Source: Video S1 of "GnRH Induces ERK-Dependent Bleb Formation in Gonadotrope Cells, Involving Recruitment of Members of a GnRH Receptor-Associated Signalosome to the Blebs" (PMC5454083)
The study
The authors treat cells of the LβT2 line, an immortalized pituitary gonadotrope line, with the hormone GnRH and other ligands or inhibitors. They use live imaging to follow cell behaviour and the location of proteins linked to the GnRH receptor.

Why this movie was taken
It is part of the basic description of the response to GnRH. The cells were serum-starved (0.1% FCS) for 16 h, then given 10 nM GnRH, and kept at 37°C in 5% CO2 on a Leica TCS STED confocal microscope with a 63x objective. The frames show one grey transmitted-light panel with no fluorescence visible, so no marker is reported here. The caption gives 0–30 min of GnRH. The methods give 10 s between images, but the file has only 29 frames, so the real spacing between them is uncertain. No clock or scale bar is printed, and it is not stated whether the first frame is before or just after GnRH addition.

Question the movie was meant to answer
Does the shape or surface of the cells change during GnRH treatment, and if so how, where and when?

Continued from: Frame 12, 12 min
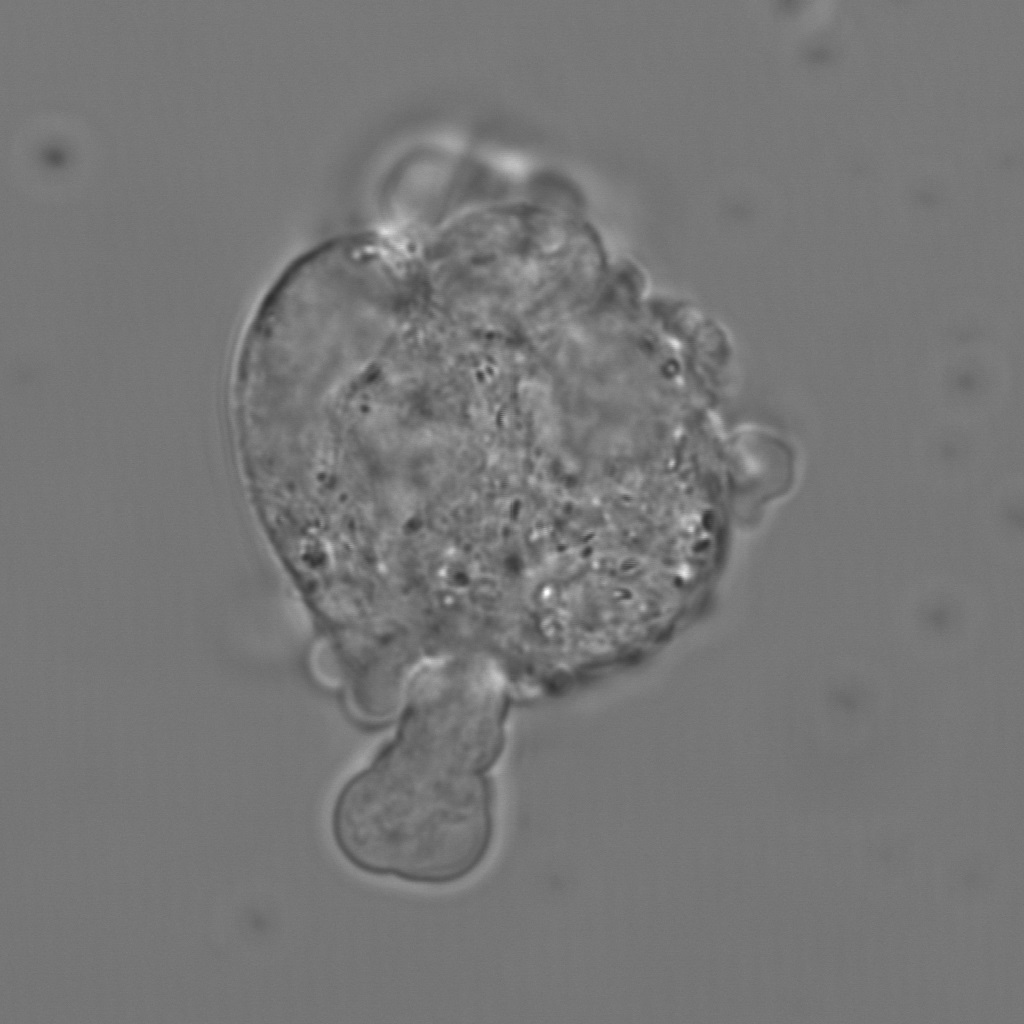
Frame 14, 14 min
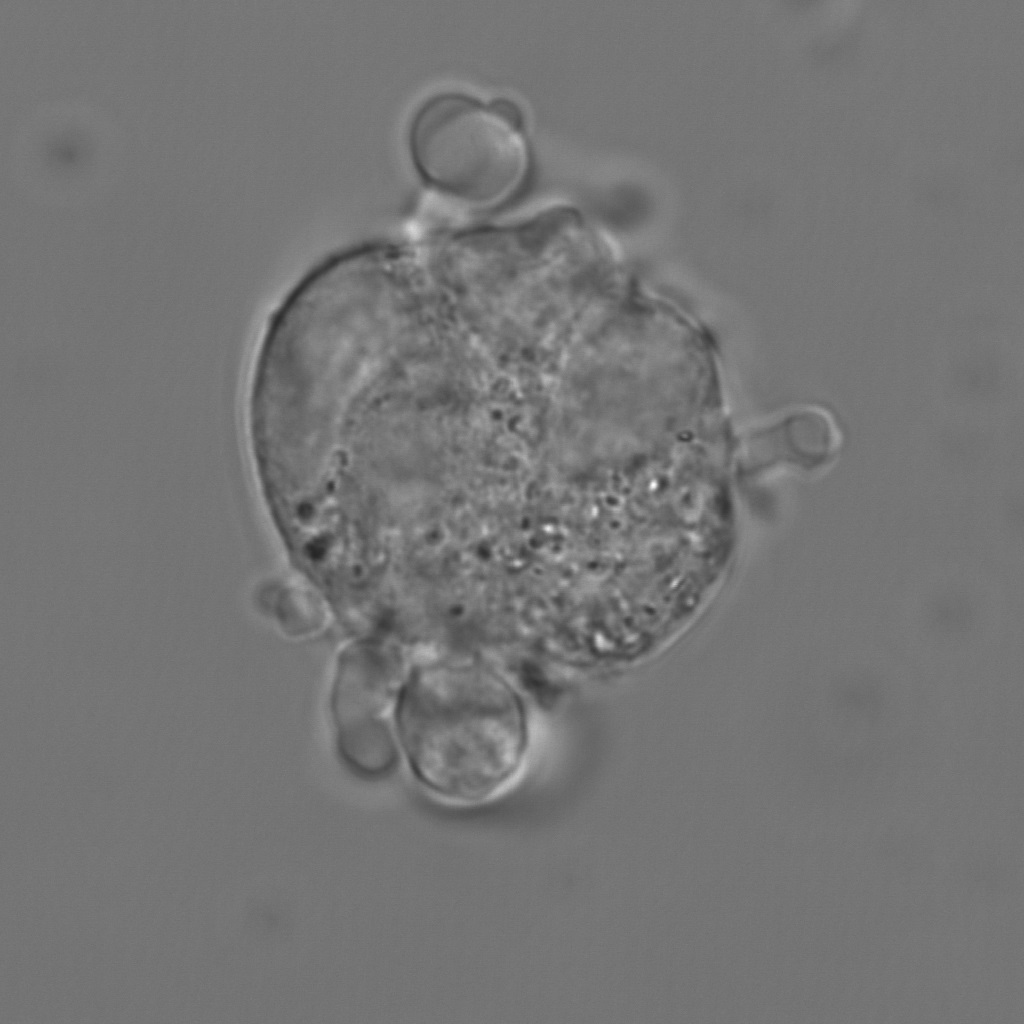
The gonadotropes are now drawing in their largest protrusion, which has shortened by roughly 40% within two minutes but still stands on the surface. Within a minute the two-lobed lower lobe shortens to a granular dome with a clear cap, then becomes a single textured sphere against the cell. Rebuilt cortex has probably contracted and squeezed cytoplasm back, with the cap a brief renewed peeling, though part of the lobe may have tilted out of focus.

The upper granular dome flattens too, and the upper free edge smooths as its small blebs disappear. Elsewhere protrusions become more stalked: a clear sphere with a small bud stands off the upper end, and a finger with a rounded tip projects from the mid free edge. Cortex probably constricts their necks while their tips yield; neither is clearly shed.

Across the seam, the lower corner again produces blebs, but most of the outer flank stays smooth. Two faint boundaries now run inward from the upper end and converge, one from the seam and one beside the opposite nucleus-like area. The granular wedge between them may be a third cell. The cell bodies remain compact and granular, without progressive swelling.

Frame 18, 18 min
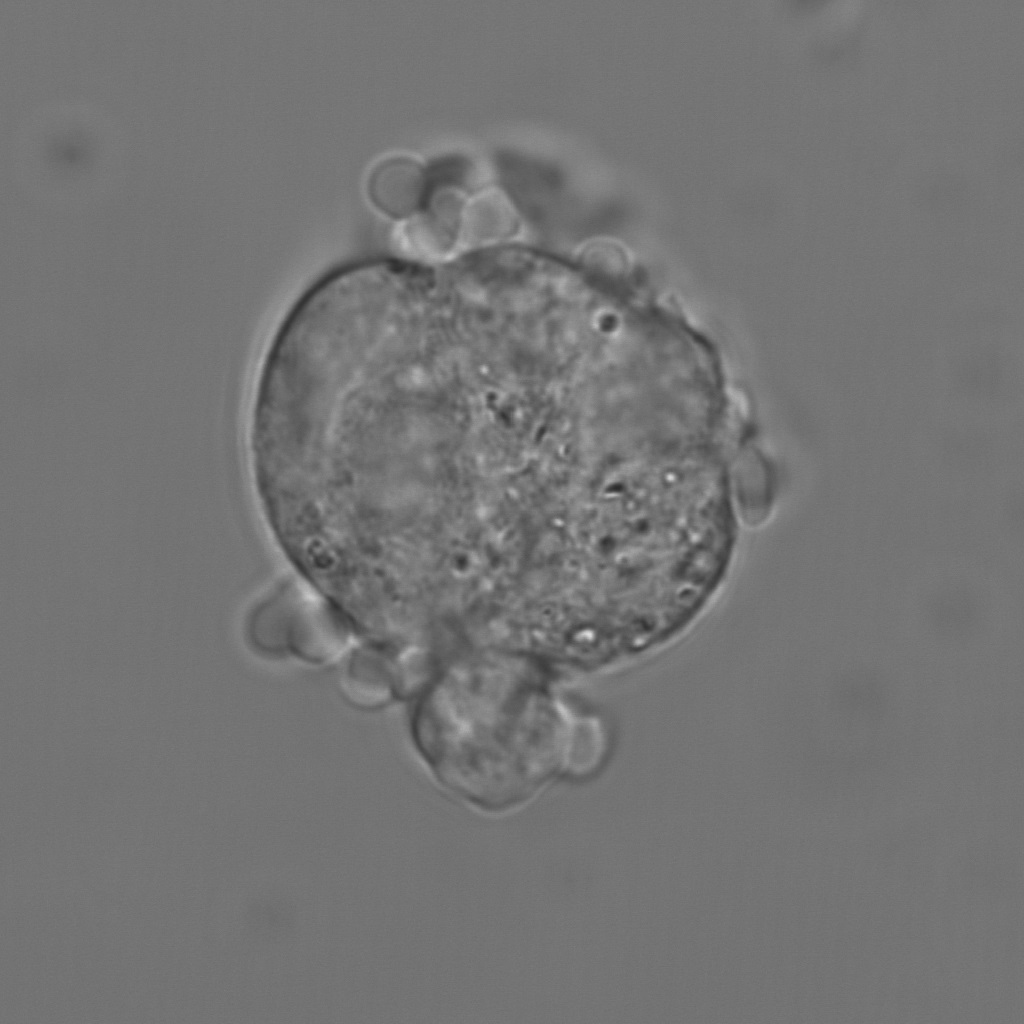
The gonadotropes keep cycling through blebs, but the lower protrusion shows that withdrawal can stall: the textured sphere never sinks into the cell. Within a minute clear lobes break out of its side and tip, then the tip lobe is absorbed and one granular lobe remains with a shrinking side bleb. Rebuilt cortex probably contains its base while weak patches repeatedly yield, and trapped organelles may slow its return.

The finger on the free edge shortens to a stubby bleb within a minute and later lies low against the margin, so retraction fits better than shedding. At the upper end, the stalked sphere gives way to shorter, clustered blebs around a notch where the seam appears to meet the surface, perhaps a persistently weak site.

The main outlines are smoother and more domed. The cell bodies have become about a quarter shorter along the axis joining the two ends than at 0 min, mostly because the upper end has drawn in, while their width has hardly changed. This fits sustained cortical tension after the tapered anchors were lost, although a higher focal plane may exaggerate it here. Granules rearrange between frames, so the cytoplasm remains mobile, with no general swelling or breakdown visible.

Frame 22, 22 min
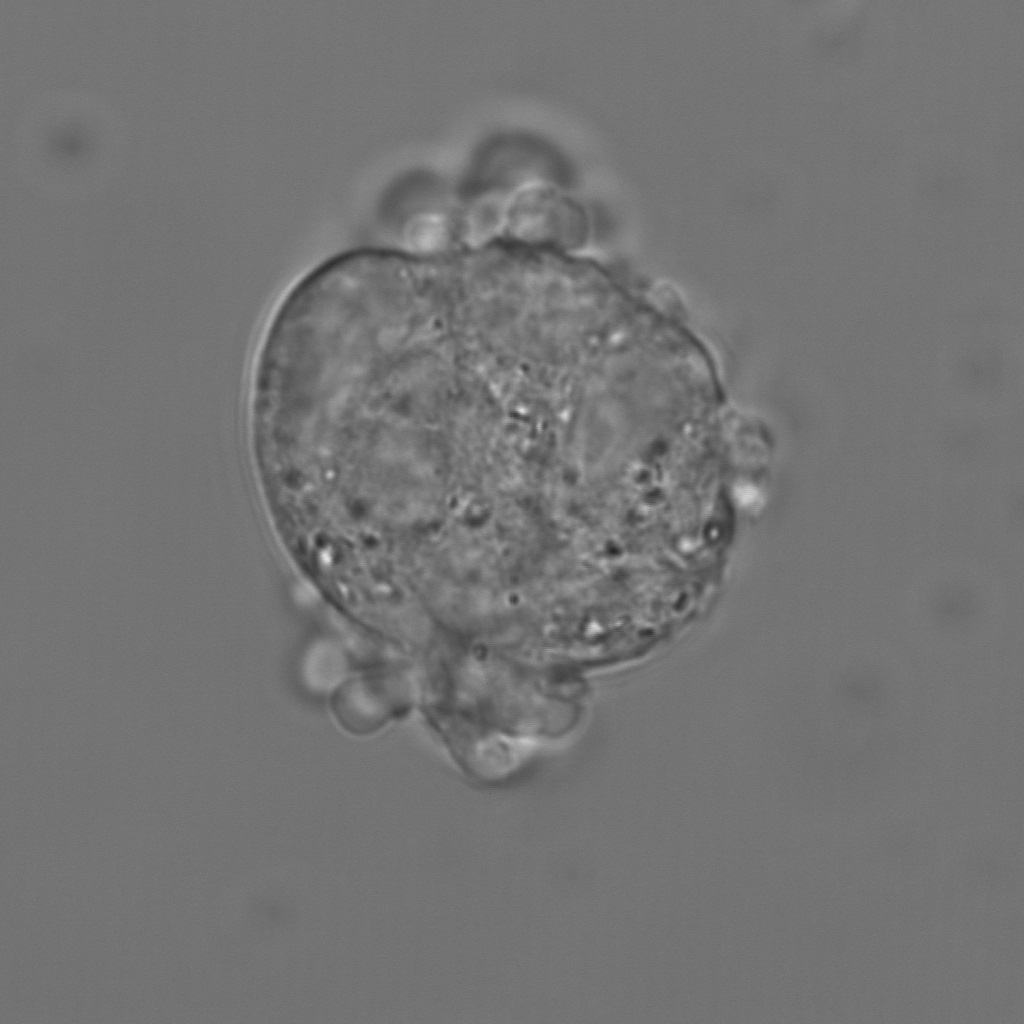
The gonadotropes still bleb after about 22 min, but the activity stays at the same few sites, so it looks like a sustained cycle rather than progressive collapse. The long-lived lower lobe keeps its granular core while clear blebs open and close at its side and tip. It then shortens into a creased, tapering stump with a small bleb at its point. Rebuilt cortex has probably squeezed some cytoplasm back, though tilt out of focus could exaggerate the loss.

The cell across the seam turns over faster: its lower-corner blebs shrink, a blurred finger projects at 21 min, and only short blebs remain a minute later. At the upper end, a large clear sphere likewise appears and shrinks within about a minute. The mid free edge keeps a changing bleb cluster, probably a persistently weak patch.

Smooth, nucleus-like ovals now flank the granular centre, supporting at least two cells. The bodies hold their size and granules keep rearranging, arguing against swelling or death.

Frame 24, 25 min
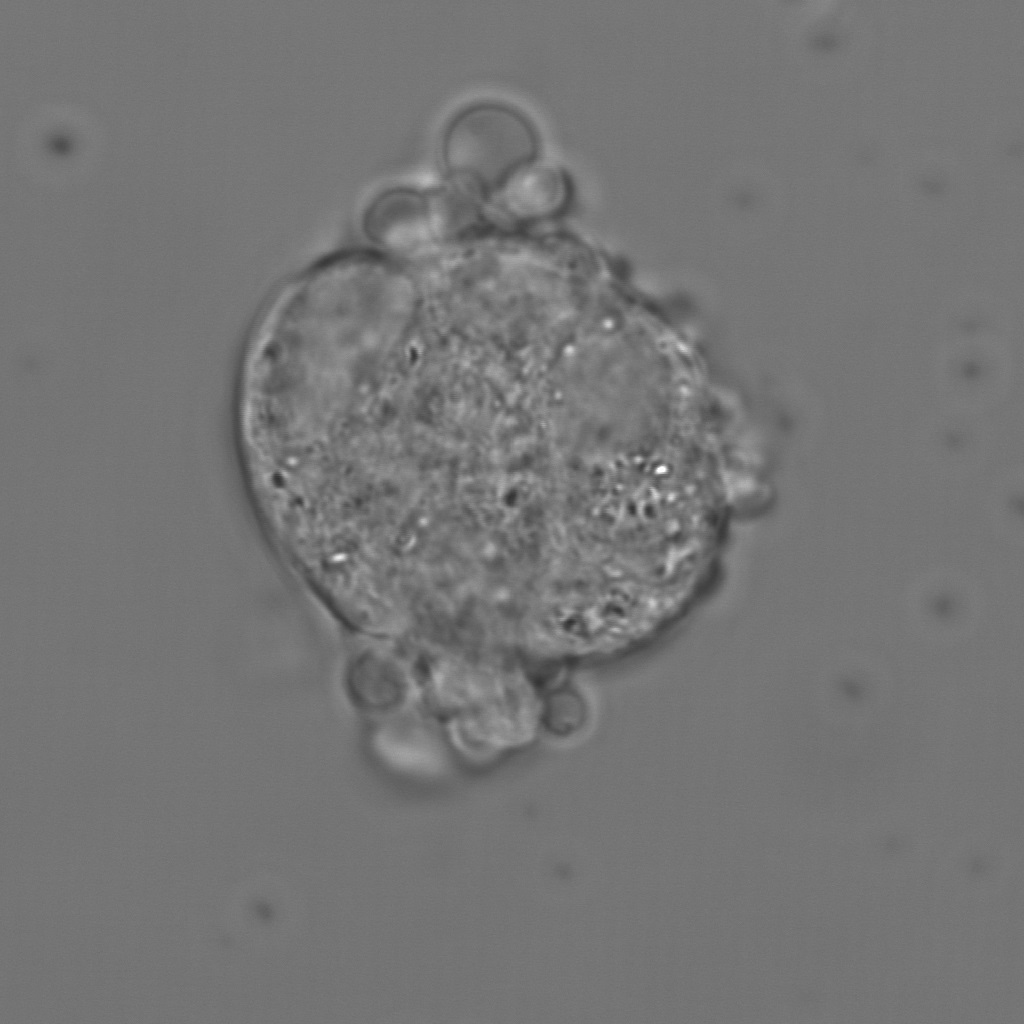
The gonadotropes are still inflating and withdrawing blebs at about 25 min, so the cortex can still rebuild and contract late in the treatment. The lower stump first rounds out, with clear blebs at its tip and side. Within about a minute it shortens into a creased, granular lobe with a thin clear cap, while the side bleb shrinks to a small sphere on a narrow base. The creases suggest excess membrane gathering as new cortex contracts beneath it.

Across the seam, the lower-corner blebs enlarge and then give way to a compact sphere with a blurred bleb beyond it. The upper cluster now includes a large, clear sphere; it may be newly inflated or an earlier blurred bleb brought into focus. The mid free edge briefly extends a necked bleb, then shows lower ones.

The focal plane has shifted, so the smooth, bounded area near the upper end across the seam cannot be called a new compartment or nuclear movement. The main bodies keep their size, with no visible breakdown.

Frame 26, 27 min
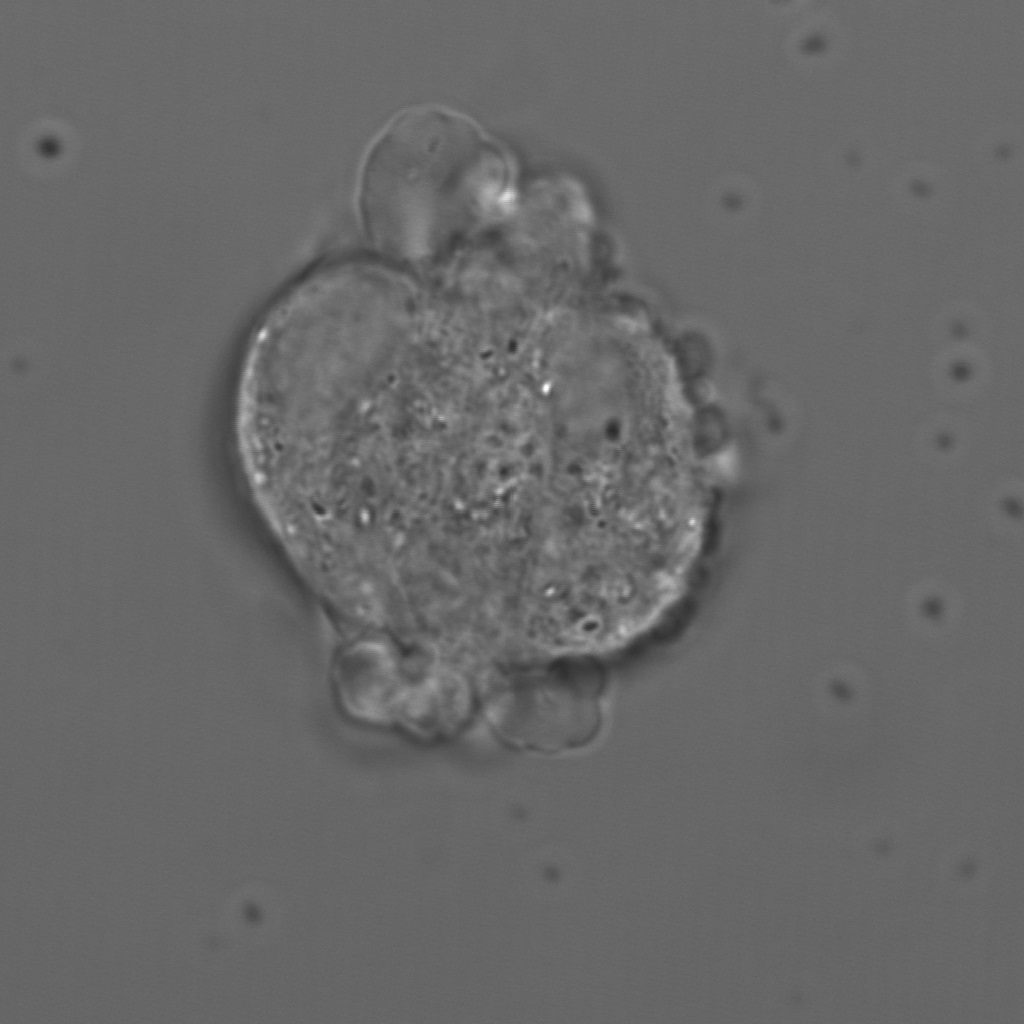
The gonadotropes are still bleb cycling near the end of the treatment, and the long-lived lower lobe is no longer recognisable. By 26 min two clearer blebs occupy its place. A minute later there is a creased, textured pair near the corner across the seam and a broad, thin-edged bleb beside it. The lobe's granular cytoplasm was probably drawn back at last, though a focus change could hide part of it.

At the upper end, the clear sphere swells into a two-lobed bleb, then gives way to a broad-based lobe with a few small particles inside, beside a new granular bulge. Membrane probably detached over a wider base, letting organelles in. The free edge shows only low blebs.

The boundaries flanking the granular centre, first faint at mid-movie, are visible again, so a third cell is probably wedged in the middle. If so, its exposed ends could produce many of the end blebs that I linked to weak attachment. The substrate is back in focus, yet no tapered sheet reaches out at either end and the bodies stay short, so both changes are probably real. The smooth outer flank persists, without visible collapse.

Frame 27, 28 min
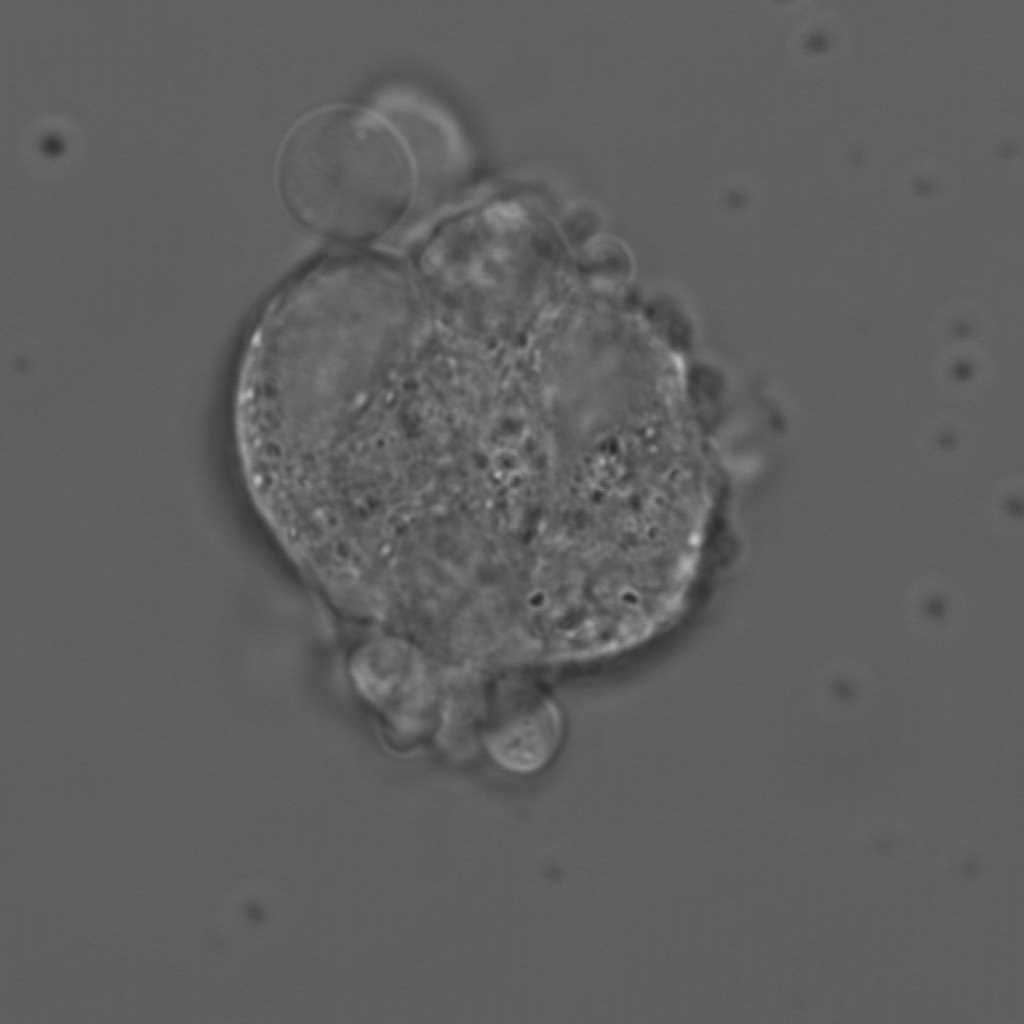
The gonadotropes are still cycling through blebs at 28 min, with no sign that the response is ending. At the upper end, the broad-based lobe has given way to a compact, textured dome, probably as rebuilt cortex contracted around its cytoplasm. A thin-walled clear sphere now stands beside it, with a blurred bleb behind. The sphere may be newly inflated or the old lobe pinched at its base, and its parent cell is unclear. At the lower end, the broad thin-edged bleb has been replaced by a smaller, particle-filled sphere, and the creased pair has compacted with a thin clear cap at its tip.

The dome continues into the granular centre between the two nucleus-like areas, strengthening the case for a wedged third cell whose exposed ends bleb most.

So far, blebbing has risen within minutes and persisted locally while the cell bodies remain intact. This shows dynamic surface remodelling during GnRH treatment, but not that GnRH, Rho kinase or myosin causes it.

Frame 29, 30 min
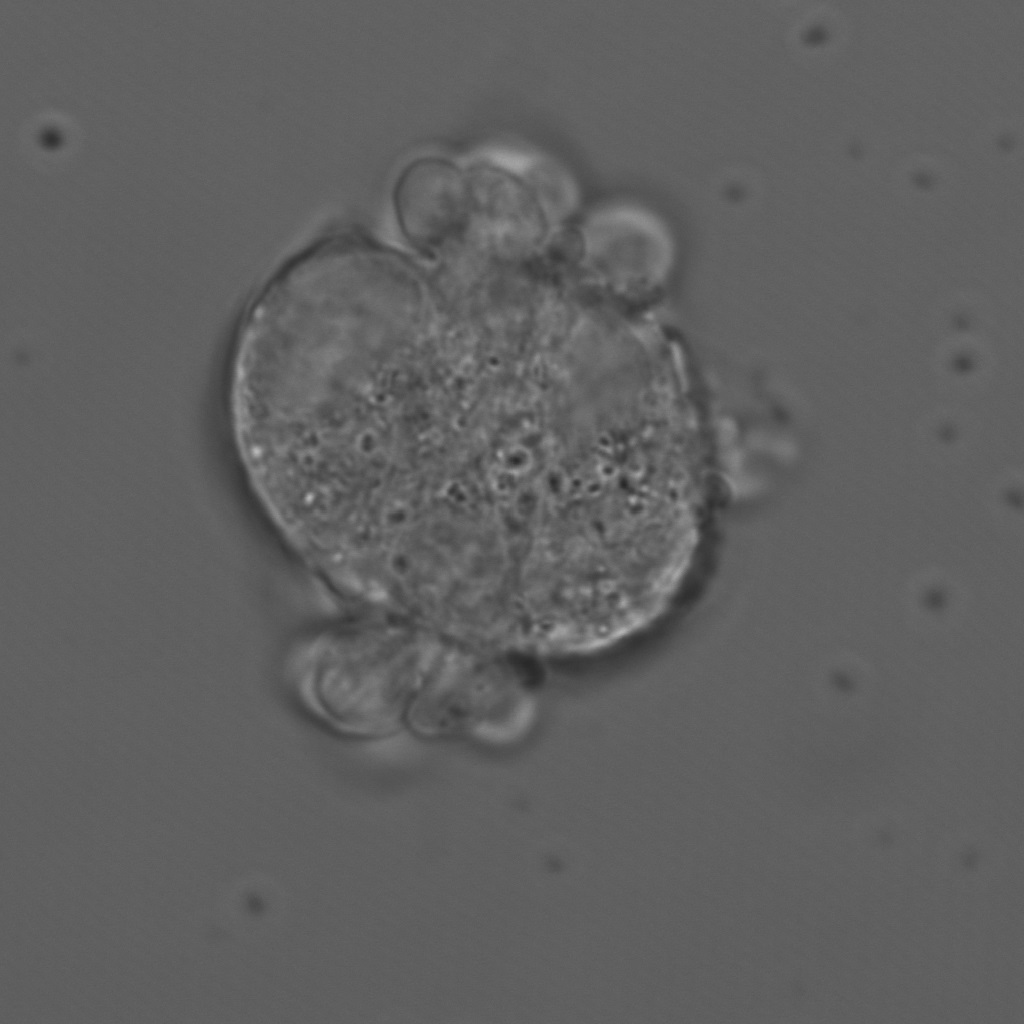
The gonadotropes are still blebbing at 30 min, and the cycle shows no sign of ending. At the upper end, the thin-walled sphere shrinks within about a minute as the textured dome beside it flattens. By 30 min joined lobes stand there, one clear and one more textured, continuous with the granular centre and divided by a cleft from the cell across the seam. The sphere therefore probably belonged to the middle cell, and its shrinkage fits cortex rebuilding and returning cytosol rather than pinching off.

A larger, blurred bleb now stands on the shoulder of the free edge, while the edge below is smoother. At the lower end, the creased pair re-expands into a broad lobe with a nested inner contour, suggesting renewed membrane peeling or overlap.

A smooth, bounded oval low in the centre may be a third nucleus, supporting the wedged cell. The bodies remain intact, arguing against collapse, but the cause remains untested.

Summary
From other work, GnRH receptors act through Gq, calcium and PKC, and GnRH engages gonadotrope actin within about 1 min (PMC5595155). When a tense cortex loses its grip on the membrane, pressure inflates a bleb in 10–30 s; new cortex then assembles under it and contracts over 1–2 min (PMC4632591). These LβT2 gonadotropes behave as that cycle predicts, though no marker shows cortex or signalling.

At 0 min their free edges are mostly smooth, with tapered sheets at both ends and two small protrusions. By 3–4 min blebs enlarge beside the sheets, and by 8 min the cell across the seam also appears to bleb. Most blebs come and go within one or two minutes at recurring sites. From 10 min one lower lobe lengthens, takes in finely textured cytoplasm and reaches a two-lobed form at 12 min. It shortens around 14 min, persists as a changing stump, and is unrecognisable by about 26 min. By 18 min the cell bodies are about a quarter shorter along the axis joining the two ends, with nearly unchanged width. Blebbing continues at 30 min without obvious swelling or breakdown.

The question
Yes, the surface changes: the gonadotropes bleb repeatedly and the group shortens and rounds up. Comparing 0 min with the 3–4 min frames shows the onset; 8, 12, 25 and 30 min show that blebbing persists. It concentrates at the two ends and patches of the free edge, while the long outer flank across the seam stays smooth. The movie answers how and where clearly for this one group. When is only partly answered: the moment of GnRH addition is uncertain, and two protrusions were already present at 0 min. Frame spacing is also uncertain, but most blebs change completely between neighbouring frames, which fits about 1 min better than 10 s. A companion movie shows GnRH-treated LβT2 cells that start smooth and bleb within the first few frames, so the behaviour is not unique to this group. Neither movie shows that GnRH is the cause: there is no untreated control or washout.

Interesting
1. The tapered sheets at both ends disappear as the bodies shorten: the upper is only a remnant by 8 min and the lower is not visible from 9 min. Neither returns when the substrate comes back into focus from 25 min, so this is probably real loss of anchorage, which may favour end blebbing. Fairly sure of the loss, unsure whether it causes or follows the blebbing; image paxillin and the cell base with GnRH or vehicle.

2. The lower lobe lasts about 15 minutes and is textured, whereas small blebs are mostly clear. Even so, at 10–12 min it holds only about a third of the cell body's density of distinct refractile granules. Cortex may rebuild slowly there, or organelles may obstruct return. Sure of the contrast, unsure of the cause; track F-actin, myosin and a secretory-granule marker, and test whether granules enter and fuse in blebs.

3. A probable third cell, wedged in the centre and outlined by converging boundaries from 14 min, may produce many end blebs while the neighbour's flank stays smooth. Cells could differ in signalling, cortex attachment or exposed surface. Moderately sure of the cell, unsure of the reason; label membranes and nuclei, then compare calcium and active ezrin cell by cell, including isolated cells.

